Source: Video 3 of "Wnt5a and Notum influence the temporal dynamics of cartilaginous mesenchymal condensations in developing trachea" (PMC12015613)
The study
The authors use mouse mutants, explant cultures and gene expression analysis to test what the non-canonical Wnt ligand Wnt5a and the Wnt de-acylase Notum do in the tracheal mesenchyme that gives rise to the cartilage rings.

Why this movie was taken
It is one of four movies comparing drug treatments with vehicle (DMSO). Larynx-trachea-lung tissue from an E12.5 Sox9KIeGFP embryo is cultured at an air-liquid interface. Green is Sox9-GFP; the paper reports Sox9 in tracheal chondroblasts and distal lung epithelium. From the order in which the text cites the movies, this one should be KN93 (5 µM, calmodulin kinase inhibitor, used to block calcium-dependent Wnt signalling); no label in the frames confirms it. Single panel, EVOS M7000 microscope. The methods say movies were recorded overnight between 24 and 42 h of culture; the exact times and frame interval of this file are not given, and no clock or scale bar is visible. The authors added an arrow and an asterisk; the asterisk marks lung.

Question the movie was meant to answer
With calmodulin kinase inhibited, what happens to the Sox9-GFP cells of the trachea over time, and does the lung keep developing in culture?

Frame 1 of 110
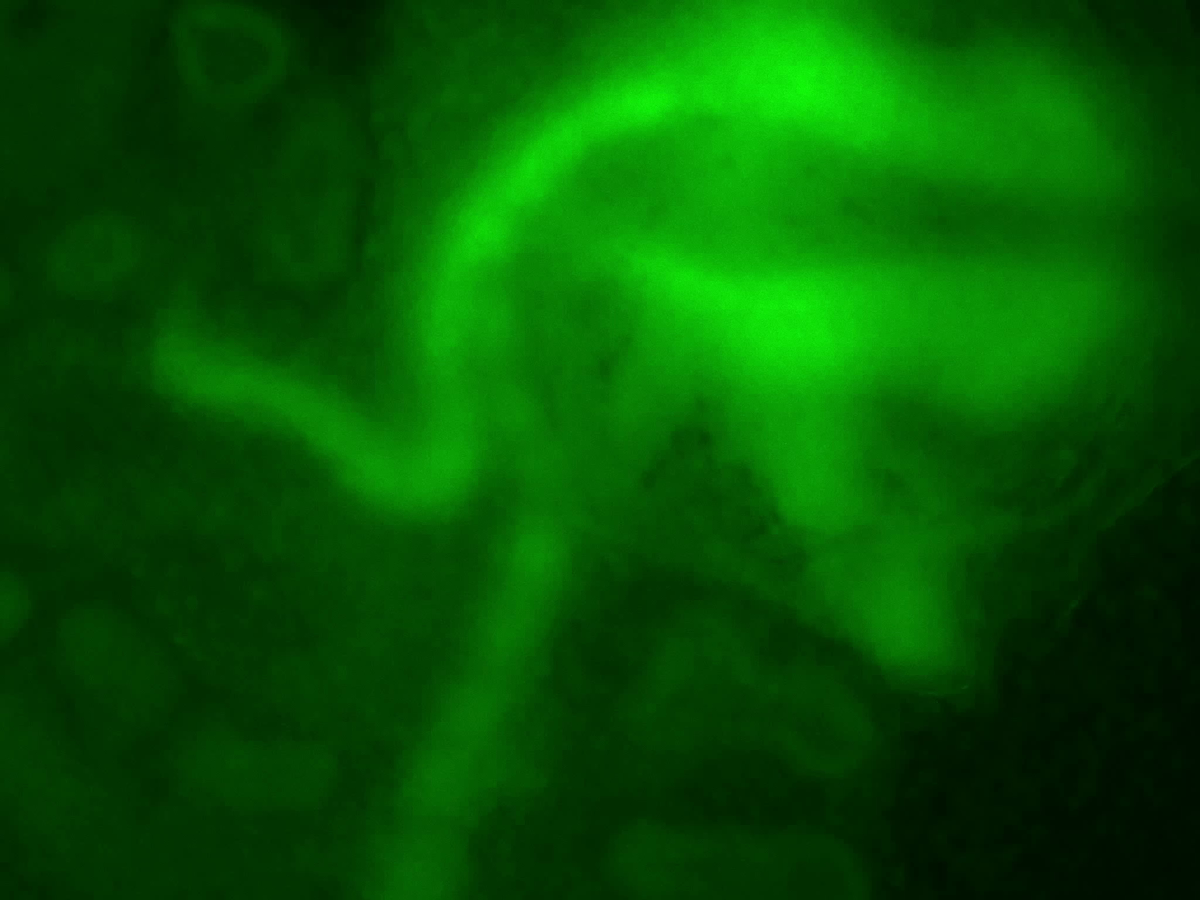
The explant is an embryonic airway at the stage when cartilage is being laid out. An epithelial tube is wrapped in mesenchyme, and in the trachea the ventrolateral mesenchyme switches on Sox9, the transcription factor that commits cells to cartilage. In normal mouse tracheas Sox9 reporter signal is even along the length at E12.5 and gathers into periodic clusters, the future rings, from E13.5 [PMC7642454]. At E12.5 Sox9 also marks distal lung epithelium and the mesenchyme around trachea and bronchi [PMC4222279]. Wnt5a can signal through calcium and calmodulin kinase; if KN93 is present, the test is how this pathway affects the way the chondroblasts gather.

At this point Sox9-GFP is strongest in the broad paired masses that are probably laryngeal cartilage primordia. From them a bright curved band descends, bends and turns toward one lung, while a dimmer straight stripe runs toward the opposite end of the explant. They are probably the two sides of the Sox9 sheet of trachea and main bronchi, though this is a guess from their layout. The straight stripe is not even: faint swellings, only about 5–10% brighter than the stretches between them, sit at fairly regular intervals, which suggests that condensation has just begun. Around the bands, faint rings and ovals are consistent with distal lung buds enclosing lumens. If filming began at about 24 h as described, this is already a cultured state, equivalent to roughly E13.5, not an untreated baseline.

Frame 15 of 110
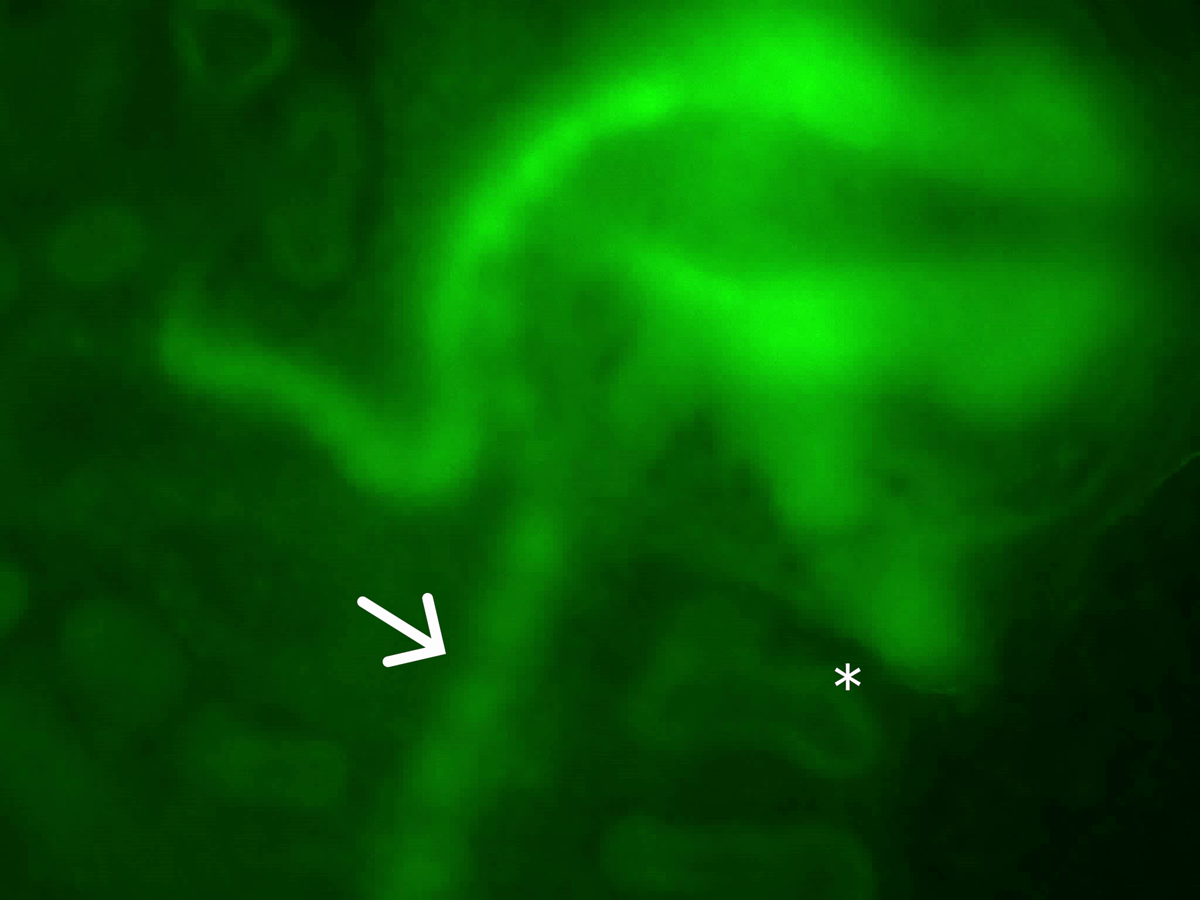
The tracheal chondroblasts keep Sox9 on and are weakly but regularly clustered. The authors' arrow points to the straight stripe, marking it as the cartilage-forming mesenchyme of interest. Along it, the faint swellings hold their order and spacing and stand out a little better, about 8–13% above the stretches between them, so they behave as early condensations joined by Sox9-positive tissue rather than as noise. A row of dimmer beads continues from the stripe's upper end toward the larynx, beside the curved band; this supports the view that stripe and curved band are two sides of one airway. Normal tracheas first show Sox9 clusters at about E13.5 [PMC7642454], so clustering at this stage of culture is plausible, and whether calmodulin kinase inhibition hastens it needs a matched control.

The bent band and the stripe both shift slightly toward the larynx while keeping their shape, probably because the surrounding tissue grows or settles rather than because their cells migrate. The lung epithelium changes modestly: the lobed outline beside the asterisk and an elongated bud opposite become clearer, while other buds change profile. This fits continued epithelial remodelling, but focus may contribute, and no new branch is evident.

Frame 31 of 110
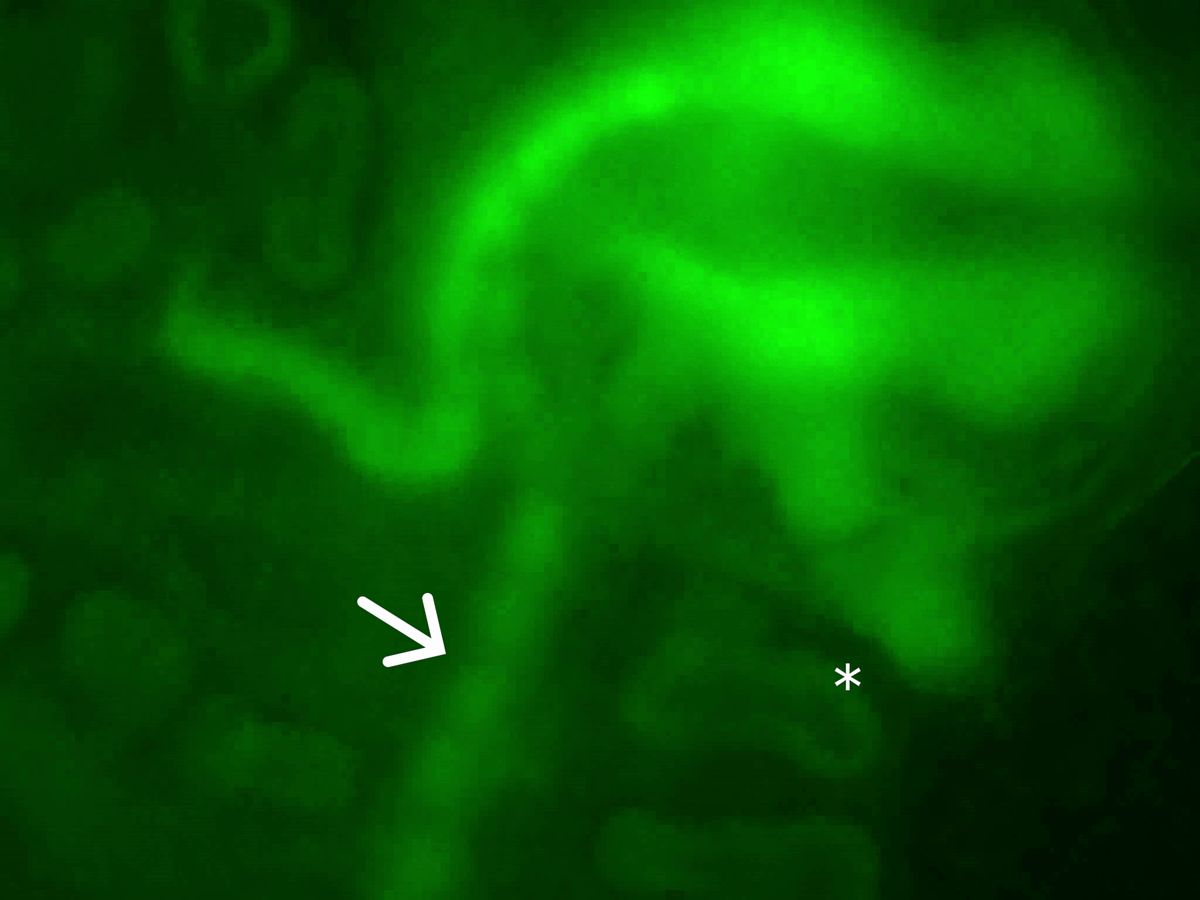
The tracheal chondroblasts remain in a chain of weak, regularly spaced clusters bridged by Sox9-positive tissue, and the pattern hardly sharpens over this interval. The cluster nearest the larynx brightens slightly and the others keep their places in the series. Identity and patterning are therefore both present, but condensation is moving slowly here, either because cells gather slowly or because blur hides small changes. Nothing here suggests that blocking calcium-dependent Wnt signalling, if KN93 is present, prevents the clusters from forming.

The bent band and the stripe again drift slightly toward the larynx, and the projection near the asterisk shifts outward as a whole. All probably ride on growth or spreading of the surrounding tissue; coordinated cell migration is less likely.

The lung epithelium remains active, though slowly. The bud beside the asterisk becomes more arched and extends a little, and some buds in the opposite lung change outline. This suggests the explant is still viable, but no clear new branch has formed, and tilt or focus could contribute.

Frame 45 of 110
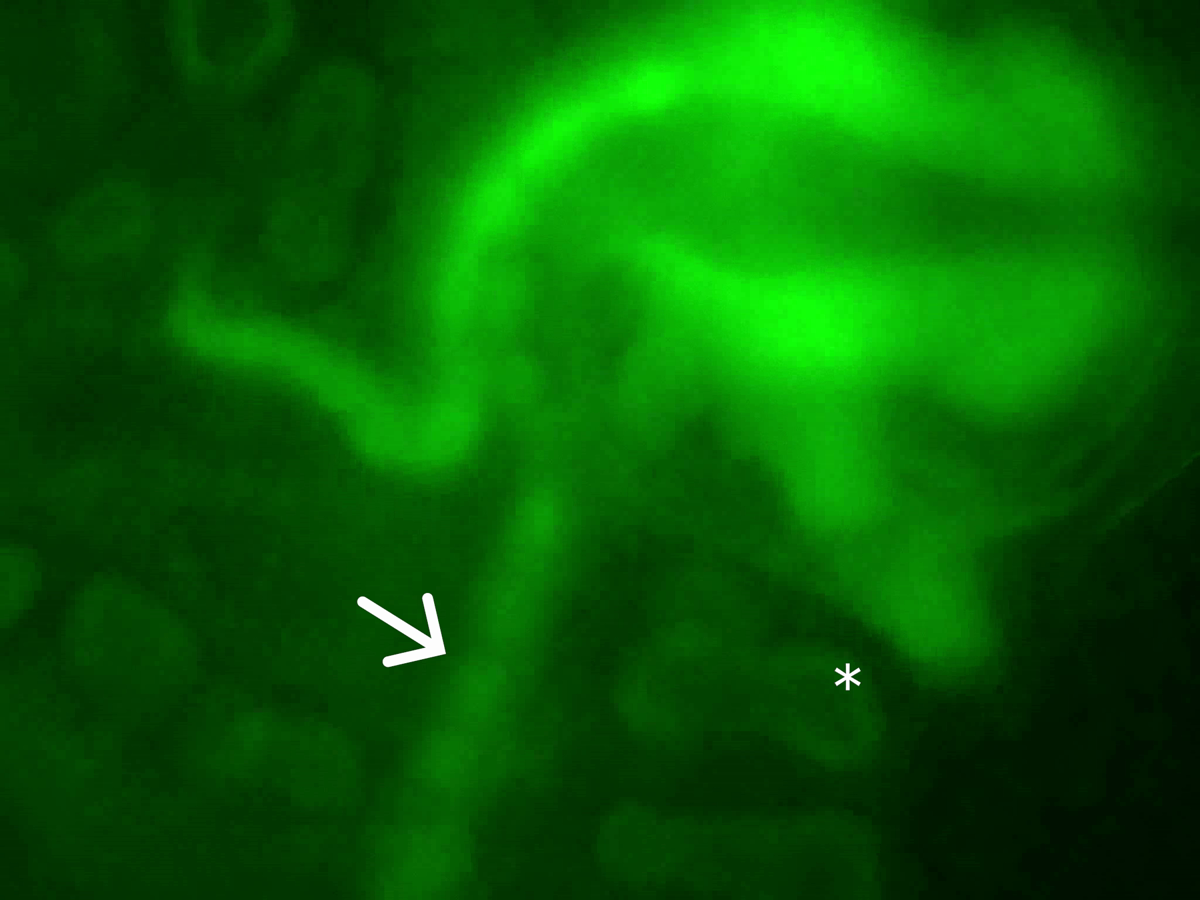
The tracheal chondroblasts keep their weak periodic clustering without a clear advance. The clusters at the laryngeal end, beside the arrow and below it are still only about 9–14% brighter than the Sox9-positive stretches between them, so no separate rings form. Sox9-GFP has not faded; the stripe has brightened slightly since the start, so nothing here suggests that the cells are losing cartilage identity. In other work with a Sox9-EGFP knock-in, GFP tracks Sox9 protein as the condensations form [PMC7642454], which makes continued Sox9 expression the likeliest reading.

The bent band and the stripe both move slightly toward the larynx, while the laryngeal masses stay nearly in place. Several buds in the lung beside the bent limb shift the same way, so the tissue is probably being carried or compacted together; this is not evidence of chondroblast migration.

The lung epithelium changes only subtly: the bud beside the asterisk looks more lobed at its inner end, but its tip has not clearly advanced and no new branch appears.

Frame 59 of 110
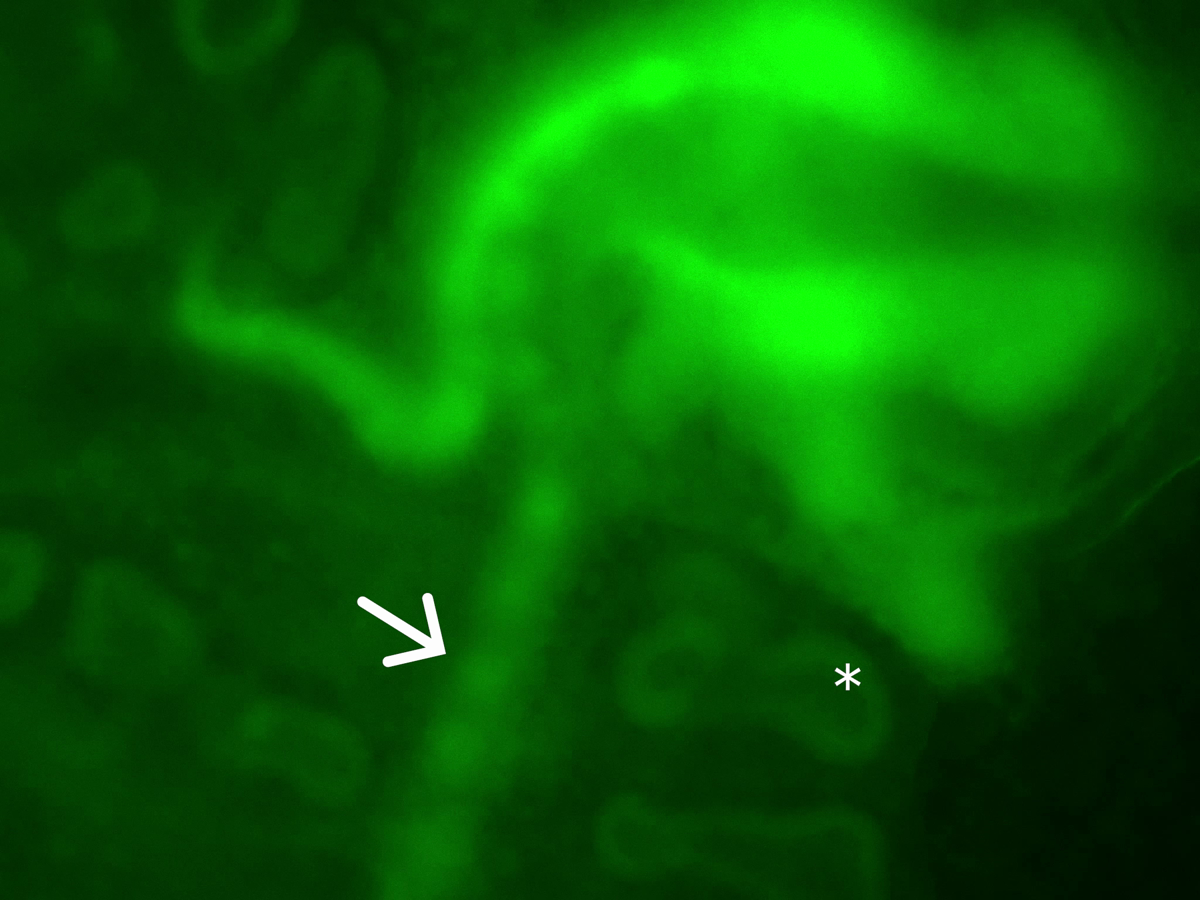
Both tissues advance in this interval: the tracheal chondroblasts gather more distinctly and the lung epithelium reshapes. Along the stripe the clusters now stand about 12–16% above the stretches between them, clearer than at any earlier point, and the same series can be followed back to the start. Sox9-positive tissue still bridges them. Slightly better focus could contribute, but the gain fits cells continuing to concentrate in the condensations already present. Scalloping along the inner edge of the curved band suggests a similar beading there.

In the lung, Sox9-positive walls outline lumens more distinctly: the inner end of the bud beside the asterisk has curled into a hook, and the bud below it has a narrower middle between flared ends. This emerges gradually and looks like epithelial reshaping, perhaps an early step toward branching, as when bud tips in other lung cultures widen before splitting. Sharper focus exaggerates the walls, and no completed new branch is visible. Still, the lung seems alive and remodelling, which argues against general toxicity.

The stripe and bent band continue their small drift toward the larynx, probably carried by surrounding tissue.

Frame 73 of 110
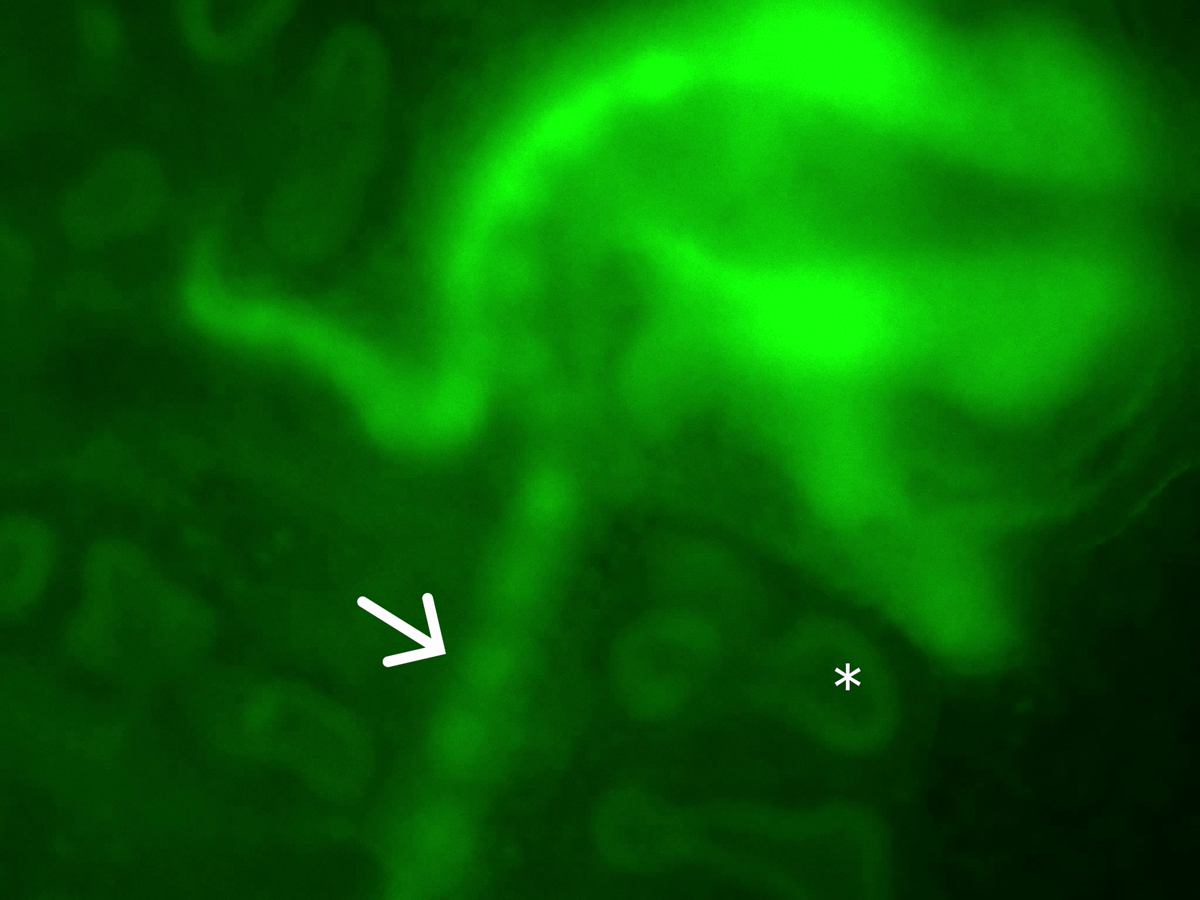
The tracheal chondroblasts keep gathering into the same regular clusters. Patches at the end nearest the larynx, beside the arrow and further down brighten, and those further down gain most relative to the stretches between them. Sox9-positive bridges still join the patches, so these are early condensations rather than separate rings. Because the series was faintly present from the first frames, this is refinement of an existing pattern, not its onset. If KN93 is present, calmodulin kinase inhibition does not prevent condensation; whether it changes the timing depends on a matched control.

The lung epithelium keeps reshaping slowly. A bud in the lung on the arrow's side becomes angular and grows a narrow corner, probably an early tip, while the bud below the asterisk keeps its rounded inner end and narrow middle; neither has completed a branch. The bent band and stripe continue their shared drift toward the larynx, probably as passive tissue movement.

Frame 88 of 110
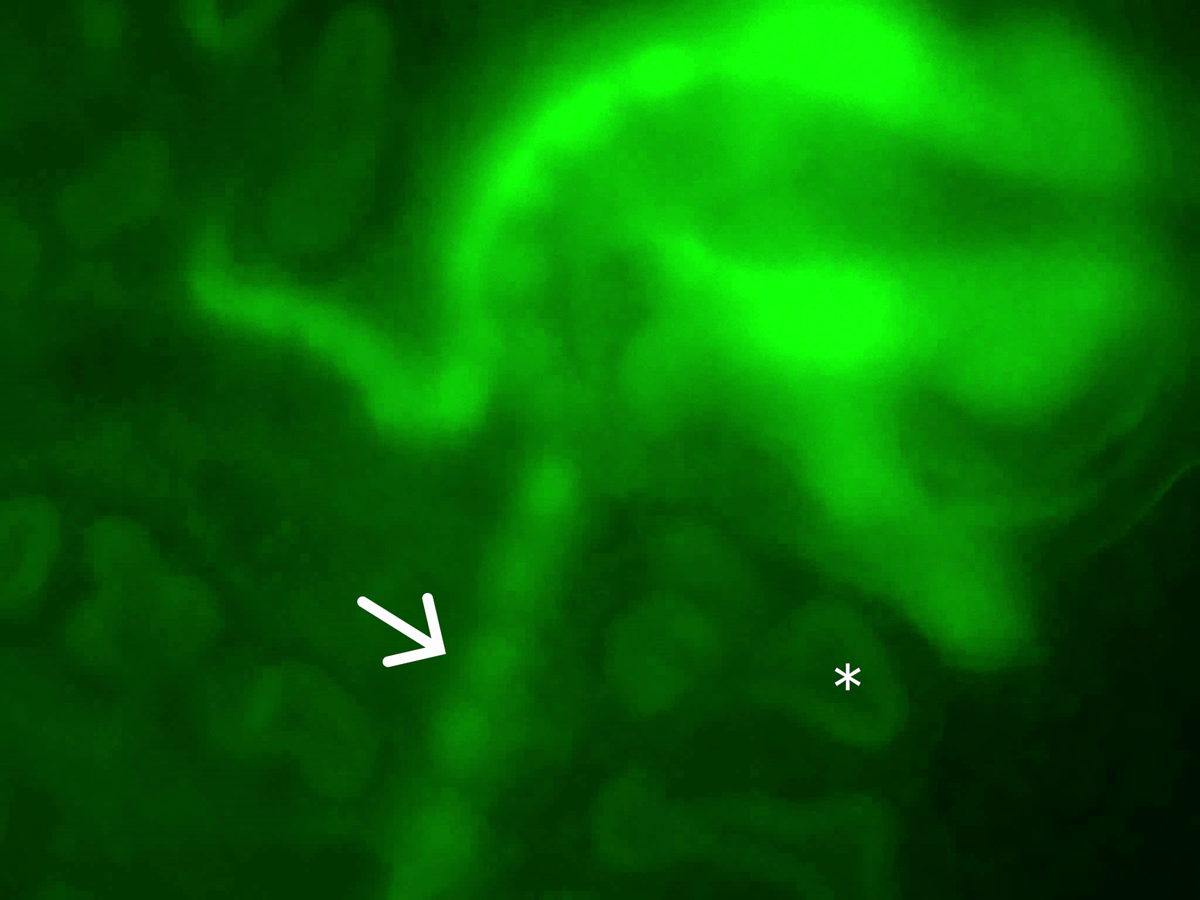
The tracheal chondroblasts hold their clustered pattern, with a slight further gain. Along the stripe, Sox9-GFP patches at the laryngeal end, beside the arrow and below it are a little brighter against the dimmer stretches between them, and they stay in order as the stripe drifts, so they reflect local clustering rather than noise. Sox9-positive tissue still bridges them, so they are not yet separate rings. Beads also show along the inner edge of the curved band near the larynx, in line with its being the other side of the same cartilage-forming airway mesenchyme. If KN93 is present, periodic patterning has gone ahead under it.

The lung epithelium now shows a clear branching step. On the arrow's side, the bud that had become angular carries three rounded tips, with a deepening cleft between two of them, as when a distal bud splits. Beside the asterisk the hooked inner end becomes a fuller, rounded profile with a less visible lumen; that bud may be folding or growing through the focal plane, so lumen closure cannot be inferred.

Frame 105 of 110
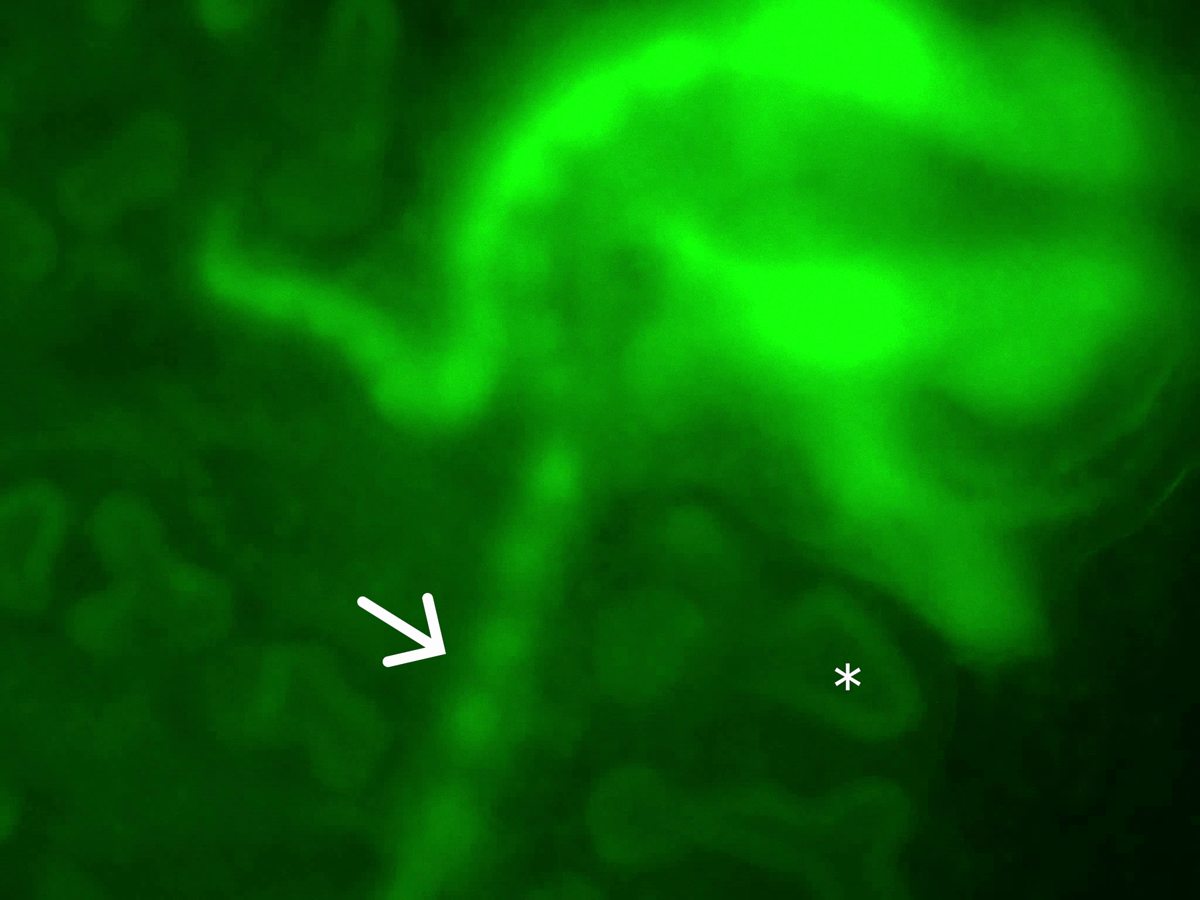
The tracheal chondroblasts are resolving further into a periodic series. Sox9-GFP patches at the laryngeal end, beside the arrow and below it are more compact and fairly evenly spaced, now about 16–20% brighter than the stretches between them, and they keep their order while the stripe drifts slightly toward the larynx. Both patches and gaps have brightened since the start, but the patches more, which fits Sox9-positive cells concentrating or raising Sox9 in the condensations. Dimmer Sox9-positive tissue still joins them, so separate rings are not complete. If KN93 is present, inhibiting calmodulin kinase has not abolished periodic patterning.

The lung epithelium gives its best evidence of branching. On the arrow's side, the three-tipped bud has deeper clefts and rounder tips around a shared lumen; below the asterisk a bud has a rounded inner end, a narrow middle and a flared, indented outer end. A compact Sox9-bright spot has also sharpened toward the larynx from the asterisk's bud, probably another bud tip entering focus. The bud at the asterisk moves slightly outward, together with the tissue around it. The lung epithelium is still developing near the movie's end, which argues against general toxicity.

